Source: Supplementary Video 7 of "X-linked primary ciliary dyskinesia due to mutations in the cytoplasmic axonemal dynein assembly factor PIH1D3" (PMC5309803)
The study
The authors look for gene variants in people with primary ciliary dyskinesia, a disease of motile cilia, and study what PIH1D3 does using patient airway cells, cultured cells and zebrafish. The zebrafish line hi1392Tg carries a transgenic insertion in pih1d3, the single zebrafish version of the gene.

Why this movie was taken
It is the control for a matching movie of a hi1392Tg mutant. It shows the pronephros (embryonic kidney) region of a control sibling embryo, living and anaesthetised with Tricaine; the text gives 48 h post fertilization for the pronephric cilia recordings. It is a single greyscale panel with no fluorescent marker: DIC (transmitted light) imaging through a 40x water immersion objective with a high-speed camera. The methods describe 1,000 frames per second; the printed clock runs from 0 to 0.2495 s over about 100 frames, about 2.5 ms per frame. Scale bar 10 µm. No structures are labelled in the frames.

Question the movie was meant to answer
Do cilia in the pronephros of a control sibling move, and if so, how and where in the field?

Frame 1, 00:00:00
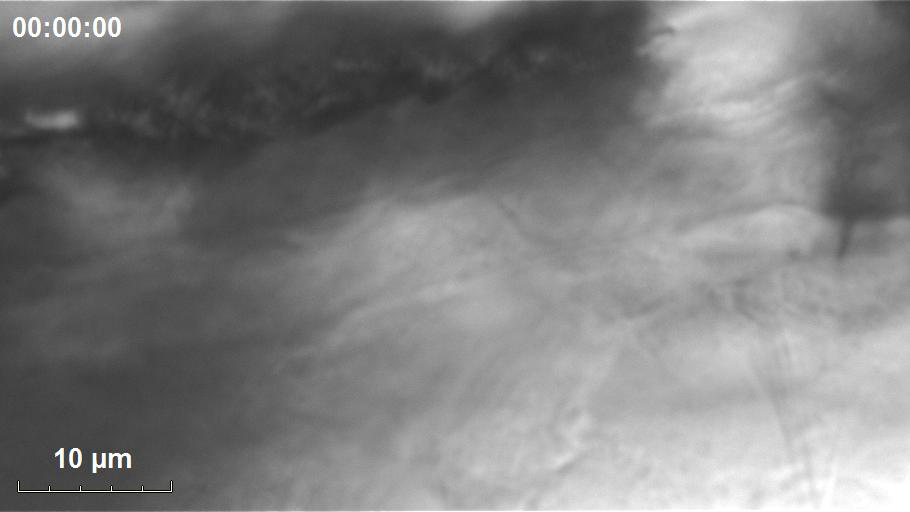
The zebrafish pronephros is a pair of epithelial tubules that carry filtrate from the glomerulus to the cloaca. In other work, multiciliated cells with about 15–16 motile cilia are scattered among transporting cells, beat in a corkscrew along the tubule and drive fluid toward the cloaca by about 50 h (PMC9844391). I recall rates near 20 Hz. Each stroke comes from axonemal dynein arms sliding neighbouring doublet microtubules. Pih1d3, also called Twister in zebrafish, is thought to help assemble those arms in the cytoplasm; twister mutants have swollen pronephric ducts and mostly immotile sperm (PMC6008050). This sibling should have working motors and gives the baseline for the hi1392Tg mutant.

At time zero the tissue is living, unstained and seen by refractive contrast, with dark patches that are probably overlying pigment cells. In the bright gap between the long pigment patch and its neighbour, fine wavy filaments rise obliquely, a shape that would fit a cilia bundle lying along a tubule lumen. Straighter oblique lines lower in the tissue could be cilia, cell borders or fibres. A single frame cannot show whether either beats.

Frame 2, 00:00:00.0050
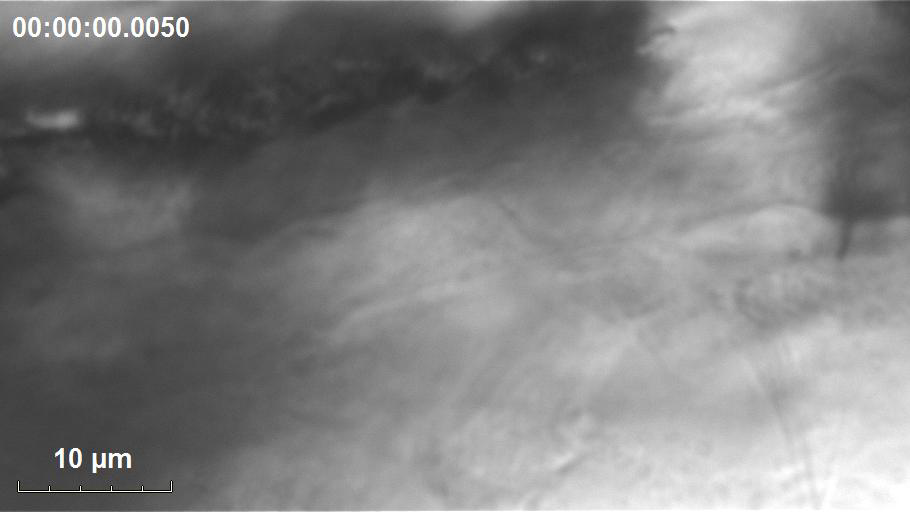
Something anchored in the tissue is bending. In the bright gap between the pigment patches, the fine wavy filaments keep their line but their bend shifts about 2–3 µm toward the neighbouring patch in 5 ms, while the pigment edges stay put. Drift of the embryo, muscle twitching or heartbeat are therefore poor explanations, and cilia bent by dynein in a tubule lumen fit. Two time points cannot yet show a rhythm.

Lower in the tissue, broad bright and dark shading changes around the straight oblique lines and under the small dark process. This shading is wider than any cilium and suggests something larger passing at another depth, such as blood cells. The straight lines barely move along their lower length, so they are probably cell borders or fibres.

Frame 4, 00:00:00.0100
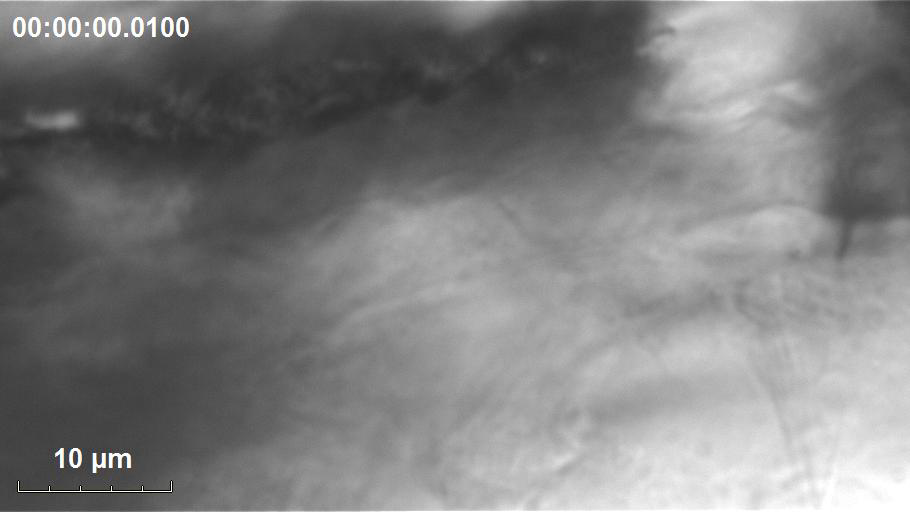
Cilia bend in the gap between the pigment patches, and bends travel along them. The earlier bend moves on toward the neighbouring patch by 0.0075 s, and a new kinked crest forms behind it by 0.0100 s. A second, fainter wavy filament continues the same oblique line beneath the long pigment patch, and its bends shift the same way by about 1.3 µm per 2.5 ms. Bends running one way along anchored filaments are what dynein sliding, switched on in turn along axonemes, would produce. The two stretches probably mark one tubule lumen crossing the field.

Below that line, a broad bright-and-dark patch moves away from the straight oblique lines in the opposite direction, nearly 4 µm per 2.5 ms. It is too broad for a cilium and much faster than the bends, so a blood cell in a neighbouring vessel is the better reading. The lower lines and pigment edges hold still.

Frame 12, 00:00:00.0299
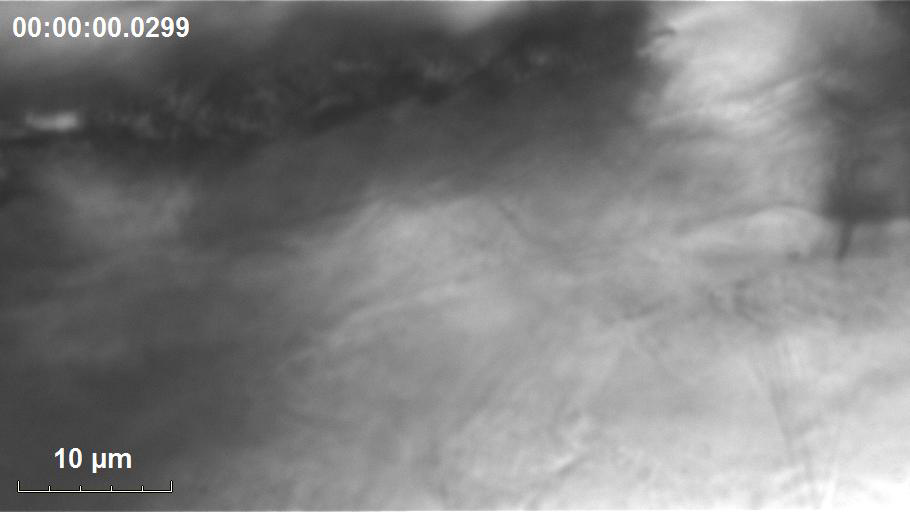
The cilia in the gap between the pigment patches complete a full beat. The kinked crest seen at 0.0100 s unfolds into gentler curves, moves toward the neighbouring patch, and the same crest returns at 0.0249 s, about 15 ms later. One return is not yet a steady rhythm, but same-place repetition is what anchored, dynein-driven filaments should show. Beneath the long pigment patch, the fainter filament keeps passing bends along its length in the same direction.

Below the ciliated line, the bright-and-dark patches do not simply vanish after crossing the oblique lines. They continue through the darker tissue and fade near the edge of the field by about 0.027 s. A new one enters from the far side of the lines and reaches them at 0.0274–0.0299 s. Long one-way travel at about 1.5 mm/s suits blood cells passing in file through a vessel beside the tubule better than bends of a fixed bundle.

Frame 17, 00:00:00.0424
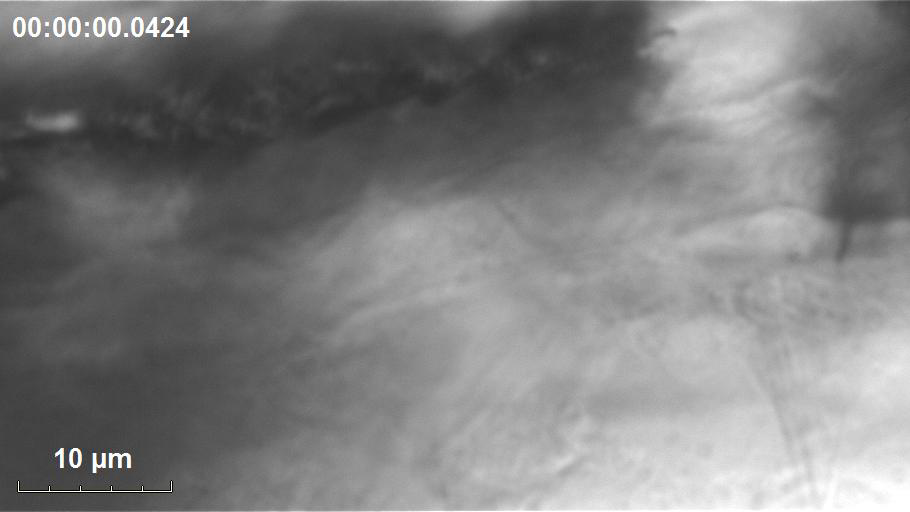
The gap cilia reach their kinked crest again at 0.0399 s, 15 ms after the last, then the bend shifts toward the neighbouring patch. Two successive cycles of equal length point to a rhythm near 67 Hz by the printed clock, well above the roughly 20 Hz I expected. Dynein activity must be switching on and off in a regular cycle along these axonemes.

Below, the vessel-like region carries a closely spaced train. One bright, dark-rimmed object crosses the oblique lines near 0.0324 s and another near 0.040 s. The leading one has travelled some 15 µm beyond the lines by 0.0424 s, and a third is entering on the far side. Because they follow one another, brightness beside the lines seems to linger or return. Blood cells moving in file would do this; the oblique lines, which barely bend, probably lie at another depth.

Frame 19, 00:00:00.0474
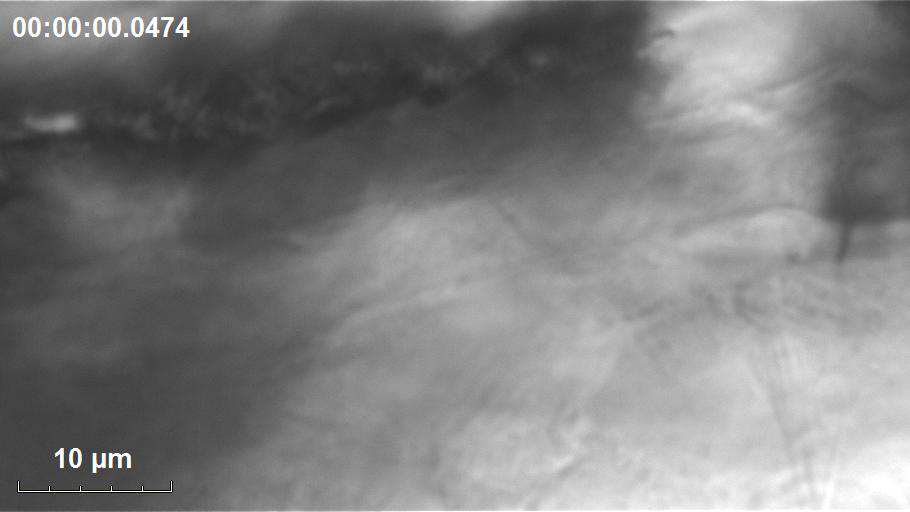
Two blood cells, most likely, are moving away from the oblique lines in file, and a third is coming up behind them. The leading bright object advances about 4 µm between 0.0449 and 0.0474 s, and the next follows a similar distance behind the first. Meanwhile the third approaches the lines from their far side. These objects cross the site from beyond the lines, as cells carried by flow would. The finer strands now distinct in the upper part of the lines are more easily explained by changing refraction behind them than by splaying.

Between the pigment patches, the cilia unfold from their crest and again slope up toward the neighbouring patch, while the pigment edges stay still. Beneath the long patch, bends in the fainter filament continue in the same direction as those in the gap, opposite to the passing cells.

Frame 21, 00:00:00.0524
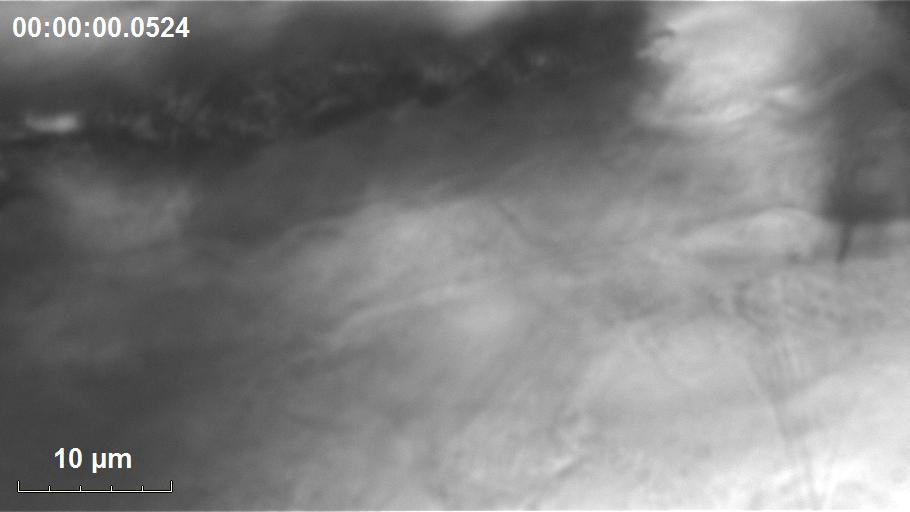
The third blood-cell-like object of the train leaves the oblique lines: a rounded bright patch with a dark underside lies beside them at 0.0499 s and has moved about 4 µm away by 0.0524 s. Objects crossed the lines near 0.0324, 0.040 and 0.0474 s, about 7.5 ms apart, with a longer gap before them. Uneven spacing on one path fits cells carried by blood flow better than a beating bundle. Shading spreads across the lines while they hold their course, so the vessel probably lies at a different depth.

Between the pigment patches, the cilia fold from a slope into a kinked crest beside the neighbouring patch by 0.0524 s. This crest comes within one frame of the time expected from the earlier 15 ms spacing. Together with the wavy filament beneath the long patch, it supports sustained dynein-driven beating along one line.

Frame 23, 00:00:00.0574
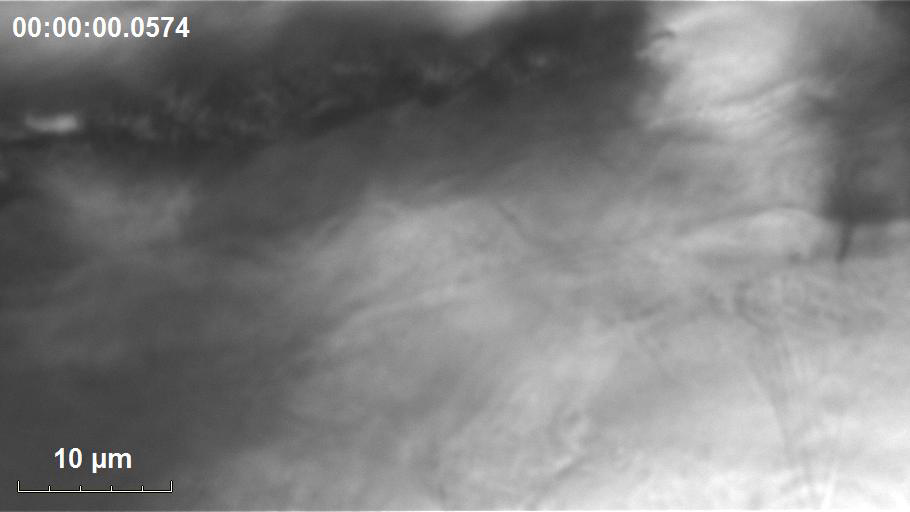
The train of probable blood cells keeps flowing past the oblique lines without stopping. Two bright objects that lie well beyond the lines each move on by roughly 2–3 µm per 2.5 ms, and fresh brightness spreads across the lower lines as more material enters from the far side. The objects seem to gather into a streak only because one follows closely behind another. Their continued travel weakens the idea of a cilia bundle swinging between fixed limits.

Between the pigment patches, the kinked crest relaxes and moves toward the neighbouring patch, leaving several nearly parallel, S-curved filaments. An S-shape at this stage means more than one bend is present along the cilia at once, as expected of bends passing along long axonemes. The fainter filament beneath the long pigment patch shows the same form more clearly, with several bends in a row about 8 µm apart.

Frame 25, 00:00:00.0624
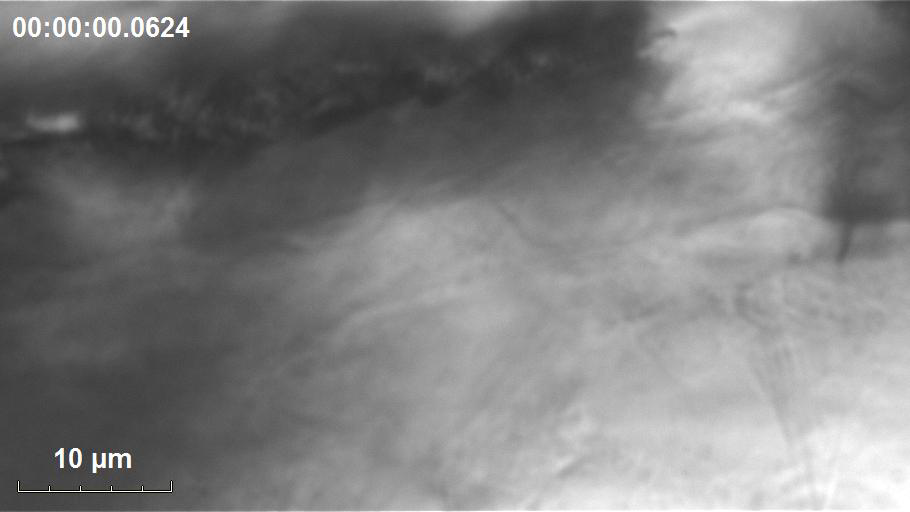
The flow of probable blood cells continues, although its edge has become harder to see. The last rounded object of the train moves farther from the oblique lines, about 3–4 µm per 2.5 ms, into the darker tissue, while the one ahead breaks up into faint bands near the far end of the path. At the same time, streaked bright and dark material follows lower in the tissue, crossing below the fixed lines. The grey tissue beside the upper lines is therefore a gap between cells at this level, not a return to rest. Several fine strands in the lines show again when nothing lies behind them.

Between the pigment patches, the S-curved cilia redraw into a slope rising toward the neighbouring patch, the shape seen at 0.0474 s, 15 ms earlier. Bends also keep travelling along the filament beneath the long patch, so both stretches of the ciliated line are active.

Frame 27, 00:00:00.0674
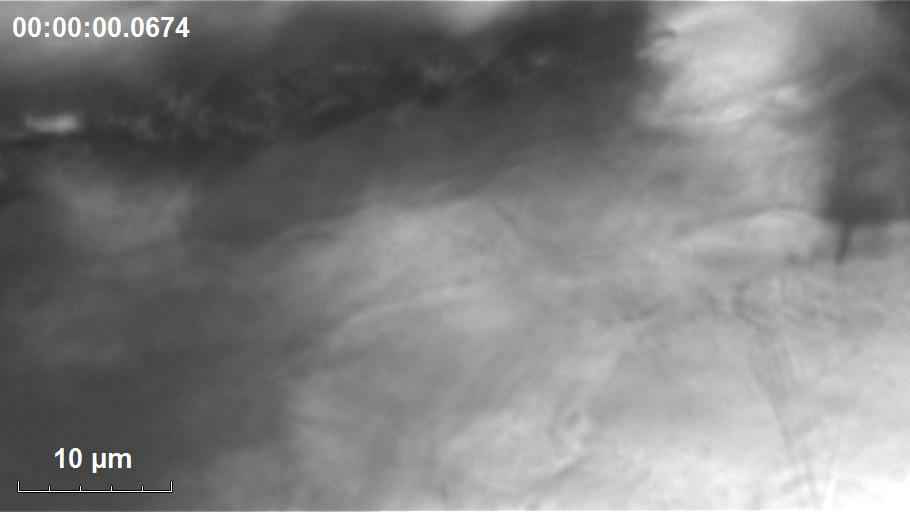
The rounded, bright object beyond the oblique lines is the last member of the train, still travelling away from them at about 1.5 mm/s. It grows sharper by 0.0674 s, probably because it has come into better focus in the darker tissue. It has now gone too far for one bundle swinging within limits, and it stays a single body, so a blood cell is the best reading. Less compact material follows lower down, and the tissue beside the upper lines stays grey between cells.

Between the pigment patches, the sloping cilia fold into a kinked crest near the neighbouring patch, as they did at 0.0524 s. The same order of shapes has returned after 15 ms, and bends on both stretches of the ciliated line run toward the neighbouring patch, against the direction of the passing cells. This is strong evidence for dynein-driven beating.

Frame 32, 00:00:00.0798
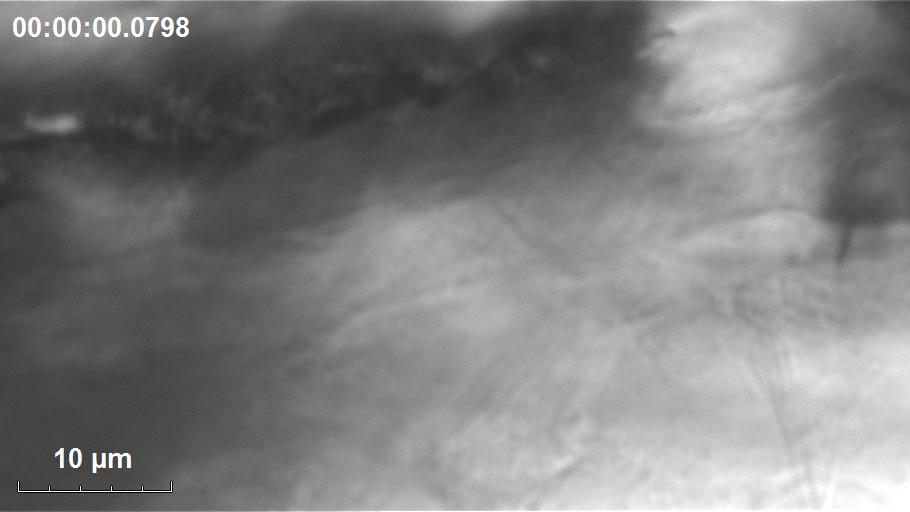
The probable blood cells pass at uneven intervals. The bright object beyond the third leaves the visible path by about 0.0724–0.0748 s, with a streaked, less compact body behind it, each moving 3–4 µm per frame, about 1.4 mm/s. A longer bright body then comes in from the far side of the oblique lines and reaches them by 0.0773–0.0798 s. Long one-way travel with gaps between bodies suits blood in a vessel beside the tubule; a cilia bundle would not send its own shape across the whole field.

Between the pigment patches, the cilia pass from the kinked crest through gentler curves back to a rising slope by 0.0773–0.0798 s, again about 15 ms after the last. Such local return, near 67 Hz by the printed clock, is the mark of anchored axonemes. The wave on the filament beneath the long patch also runs on without pause.

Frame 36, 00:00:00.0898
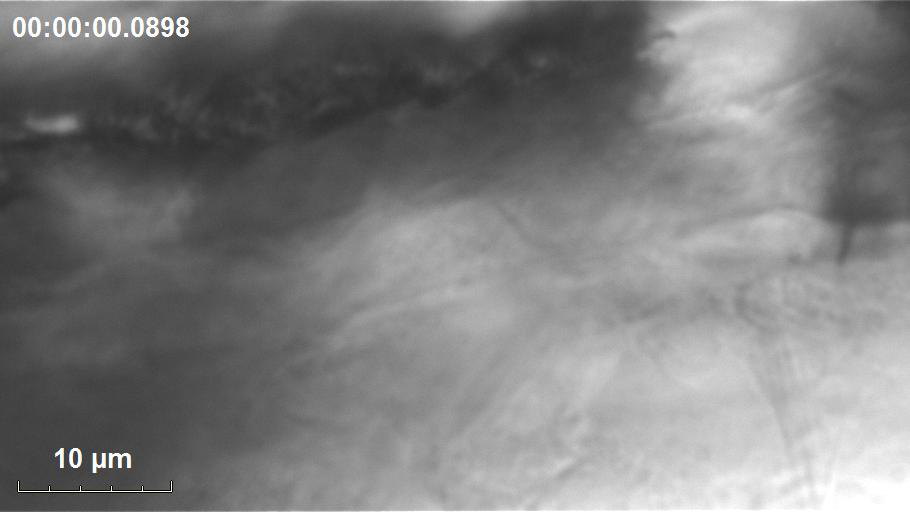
The cilia between the pigment patches pass through another complete beat. The slope at 0.0798 s folds into a bright kinked crest by 0.0823 s, softens into a rounded wave at 0.0848 s, moves toward the neighbouring patch and returns to parallel rising strands by 0.0898 s. Crests near 0.0524, 0.0674 and 0.0823 s are about 15 ms apart. Successive crests look alike and no alternate-crest pattern appears, so one crest is best read as one beat, near 67 Hz by the printed clock.

Beneath the long pigment patch, the fainter filament carries several bends at once in a row, each moving the same way. In other work, multicilia beating in the pronephric tubule form such a rhythmic sinusoidal wave (PMC7112233).

Below, a long bright body with a dark rim crosses the oblique lines and moves on in the opposite direction, about 3–4 µm per frame. It is probably one or two blood cells passing end to end.

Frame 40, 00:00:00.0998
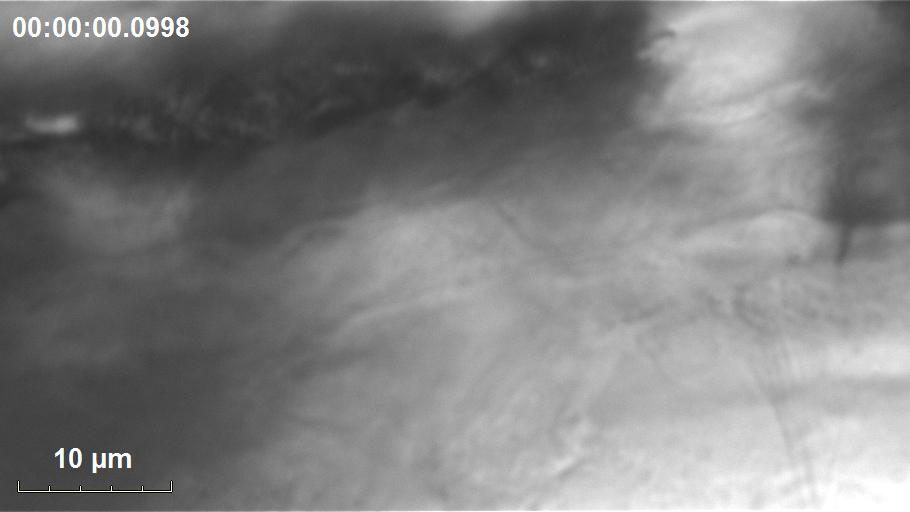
The cilia between the pigment patches keep their beat, and the fourth crest falls where the earlier rhythm predicted. The strands steepen through 0.0923–0.0948 s, fold into a bright kinked crest beside the neighbouring patch at 0.0973 s and round off by 0.0998 s. Crests again lie 15 ms apart to within a frame, which supports working dynein. The filament beneath the long patch is also active: its bends move about 1.3 µm per frame toward the gap, roughly 0.5 mm/s.

Below, the long bright body seen crossing the oblique lines earlier continues away from them through the mid-field, shifting 3–4 µm per frame, so the region is not quiet even though the tissue next to the lines turns grey. The next body enters on the far side at 0.0973 s and reaches the lines by about 0.0998 s. Fine mid-field striations change as these bodies pass and show no beat, so they are probably fixed tissue seen through changing refraction.

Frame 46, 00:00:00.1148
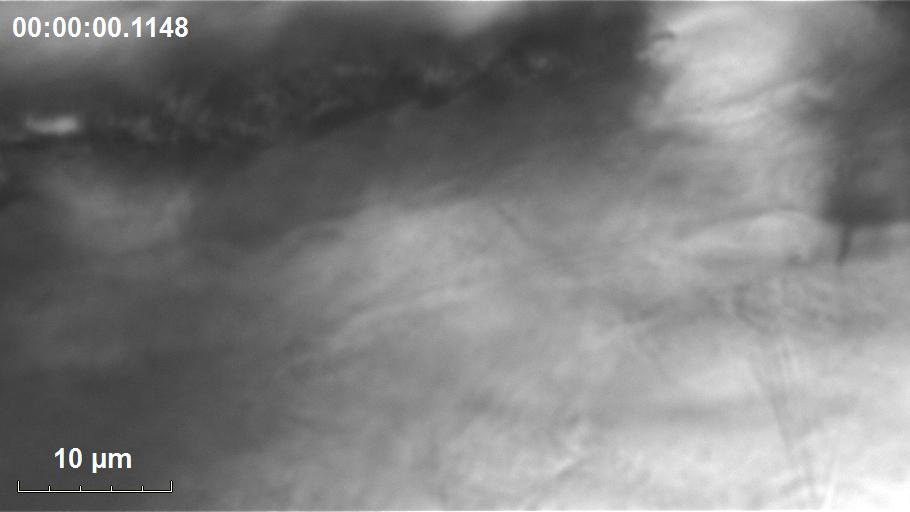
The cilia between the pigment patches complete another beat. From the rounded wave at 0.0998 s they loosen into gentler curves, rise again as sloping strands by 0.1098 s, fold into a kinked crest at 0.1123 s and round off at 0.1148 s. This crest again comes 15 ms after the last, within one frame, as expected if dynein arms repeatedly bend anchored axonemes. Six frames per cycle also favour the printed clock, since at 1,000 frames per second the rate would be an implausible 167 Hz. The filament beneath the long pigment patch beats alongside it.

Below, the long body leaves by the far end of the path, and the bright front with its dark band crosses the still lines near 0.105 s and keeps going. The bright patch beside the lines at 0.1123–0.1148 s belongs to a following body about 10 ms behind. One-way passage at such uneven spacing fits blood cells in file.

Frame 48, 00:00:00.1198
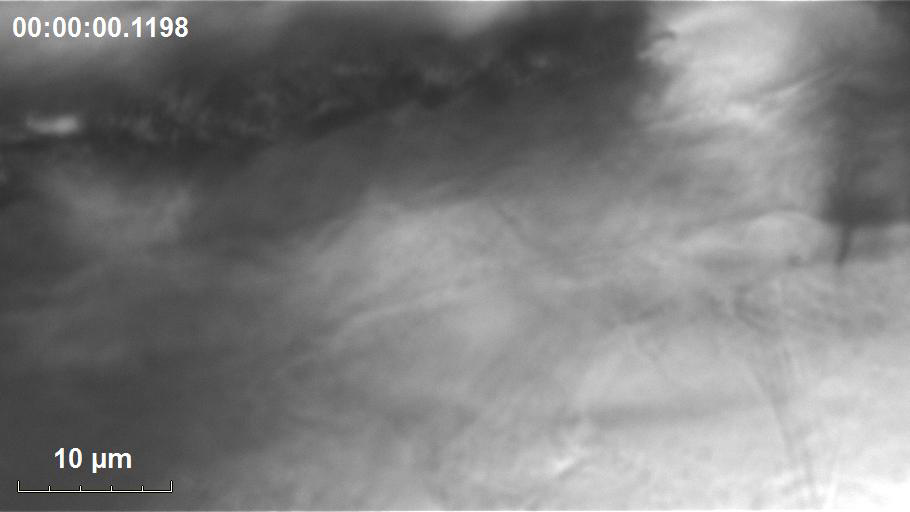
Whole bodies are passing beside the oblique lines, most likely red blood cells. From the bright patch at 0.1148 s, the nearer one moves away from the lines by about 3–4 µm per frame, roughly 1–1.5 mm/s. By 0.1198 s it gives a pale, dome-shaped area with a curved leading edge and a dark band along its underside, close behind another bright body. The size, about 10–12 µm with its shading, would suit a cell somewhat out of focus in a vessel beside the tubule. The lines stay still and may supply part of the outline.

The cilia between the pigment patches are between crests: the rounded wave moves toward the neighbouring patch and the strands begin to slope again. The next crest is due near 0.127 s if dynein keeps the same rhythm. Bends on the filament beneath the long patch travel the same way, opposite to the passing cells.

